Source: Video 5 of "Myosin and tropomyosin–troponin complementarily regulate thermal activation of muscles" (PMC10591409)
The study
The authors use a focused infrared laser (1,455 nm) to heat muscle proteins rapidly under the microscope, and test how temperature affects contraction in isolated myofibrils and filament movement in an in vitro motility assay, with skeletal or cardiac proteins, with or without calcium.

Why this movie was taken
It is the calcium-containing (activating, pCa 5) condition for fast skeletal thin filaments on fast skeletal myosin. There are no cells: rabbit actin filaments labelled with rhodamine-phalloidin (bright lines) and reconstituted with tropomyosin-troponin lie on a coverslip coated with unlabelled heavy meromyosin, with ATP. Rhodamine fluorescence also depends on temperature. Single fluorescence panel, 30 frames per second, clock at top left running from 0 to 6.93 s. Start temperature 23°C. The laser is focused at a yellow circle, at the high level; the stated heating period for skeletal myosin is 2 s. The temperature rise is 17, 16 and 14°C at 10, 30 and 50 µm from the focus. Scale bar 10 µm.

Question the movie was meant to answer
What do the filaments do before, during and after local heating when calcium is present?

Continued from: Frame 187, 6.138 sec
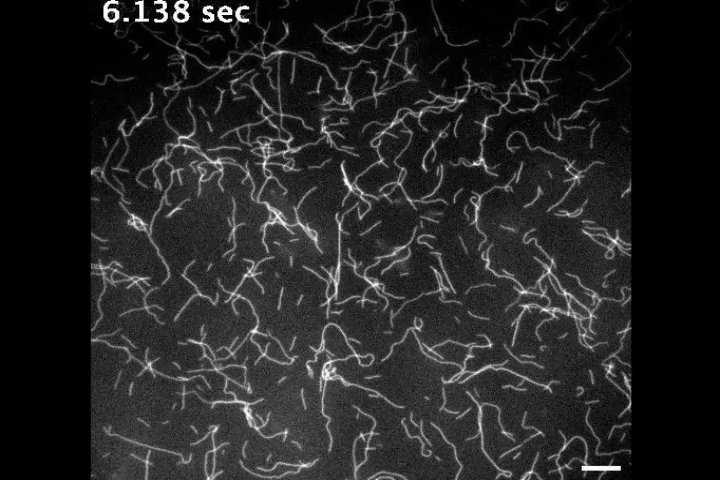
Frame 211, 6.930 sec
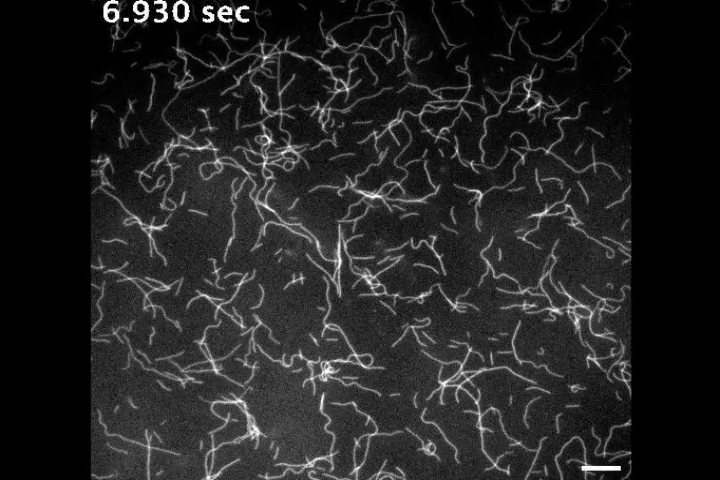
Myosin is still sliding the calcium-activated filaments almost 3 s after heating ended, so neither motors nor regulation shows lasting damage. Free filaments typically advance 5–6 µm in 0.79 s, and moving ones run at about 6.5 µm/s: under a third of the hot pace and within roughly a tenth of the 6 µm/s baseline. Rhodamine on the filaments stays steady near its unheated level, so cooling is essentially complete. Heating therefore raised speed about 3.4-fold; over a rise of 14–17°C this gives a Q10 of roughly 2.1–2.4.

The taut strand still lags behind its neighbours although its upper link has parted, which weakens the idea that this link supplied the drag. Its upper end creeps about 3 µm, or 4 µm/s, toward a lower end that hardly moves, while another filament from the left joins it. Probably its lower end is pinned, or bundled filaments oppose one another. Elsewhere, the knot near the left edge opens, and a strand draws its tail out of the tangle below the focus. With calcium present, heating therefore mainly changed the speed of sliding that was already on, almost fully reversibly.

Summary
Myosin heads fixed to the glass bind actin, stroke and detach with ATP, pushing each thin filament along its own axis. At pCa 5, calcium on troponin is expected to let tropomyosin expose actin, and the filaments slid from the start at 23°C, at a steady 6 µm/s. The heating circle appeared at 1.980 s, and by 2.013 s rhodamine had dimmed across the field, reporting warmth. By 2.046 s myosin drove filaments at about 15 µm/s, and from about 2.15 to 3.93 s at about 20 µm/s. This is probably because warm heads release ADP and detach sooner. Filaments stayed surface-bound, while many rings opened and strands rearranged.

The circle was gone at 3.960 s. Rhodamine on the filaments recovered by about two-thirds at once and the rest over roughly a second. Sliding slowed alongside it, to 8–9 µm/s by 4.356 s, about 7 µm/s by 5.247 s and 6.5 µm/s near 6.930 s. Motors and calcium regulation thus kept working through the heat and afterwards.

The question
Before heating the filaments already slide (0–1.947 s). During heating they speed up within tens of milliseconds to about 3.4 times the baseline (2.046–3.927 s). Afterwards they slow to within about a tenth of it but keep moving (3.993–6.930 s). The movie answers this clearly: motion is on throughout, and heat changes its speed, almost fully reversibly. The gain gives a Q10 of roughly 2.1–2.4; a similar assay with cardiac regulatory proteins found 6.4 µm/s at 25°C and 17.9 at 41°C at pCa 5 (PMC7179743).

It cannot show by itself that calcium is required, or separate faster myosin cycling from a change in regulation. In the calcium-free companion movie with the same heating, filaments hardly move at 23°C, slide while warm and nearly stop again within a few tenths of a second. Heat can therefore also act on regulation; unregulated actin would be needed to isolate the motor's share.

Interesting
1. Rings that lasted through the 23°C period mostly opened during heating, and fewer seem present at 6.930 s. Faster driving may free filaments or break them. Moderately sure of the loss, unsure of the cause: some rings opened unheated, and new ones formed when hot. Test: score ring lifetimes and filament lengths in heated and unheated fields, at several myosin densities.

2. Cooling has a fast and a slow part, seen in both speed and filament rhodamine; the calcium-free movie shows the same slow rhodamine tail. Residual warmth is therefore the likelier cause than slow regulation. The haze between filaments, unlike the filaments, stays well below its starting level; bleaching or loss of dissolved dye could explain that. Fairly sure of the pattern, less of the cause. Test: calibrate filament rhodamine against temperature, and repeat with unregulated actin.

3. One strand became taut and crept near 4 µm/s or less while neighbours slid. It may be a pinned or opposing bundle, showing how load slows myosin. Fairly sure it is local; cause unknown. Test: label filament polarity, or add defined actin-binding obstacles.

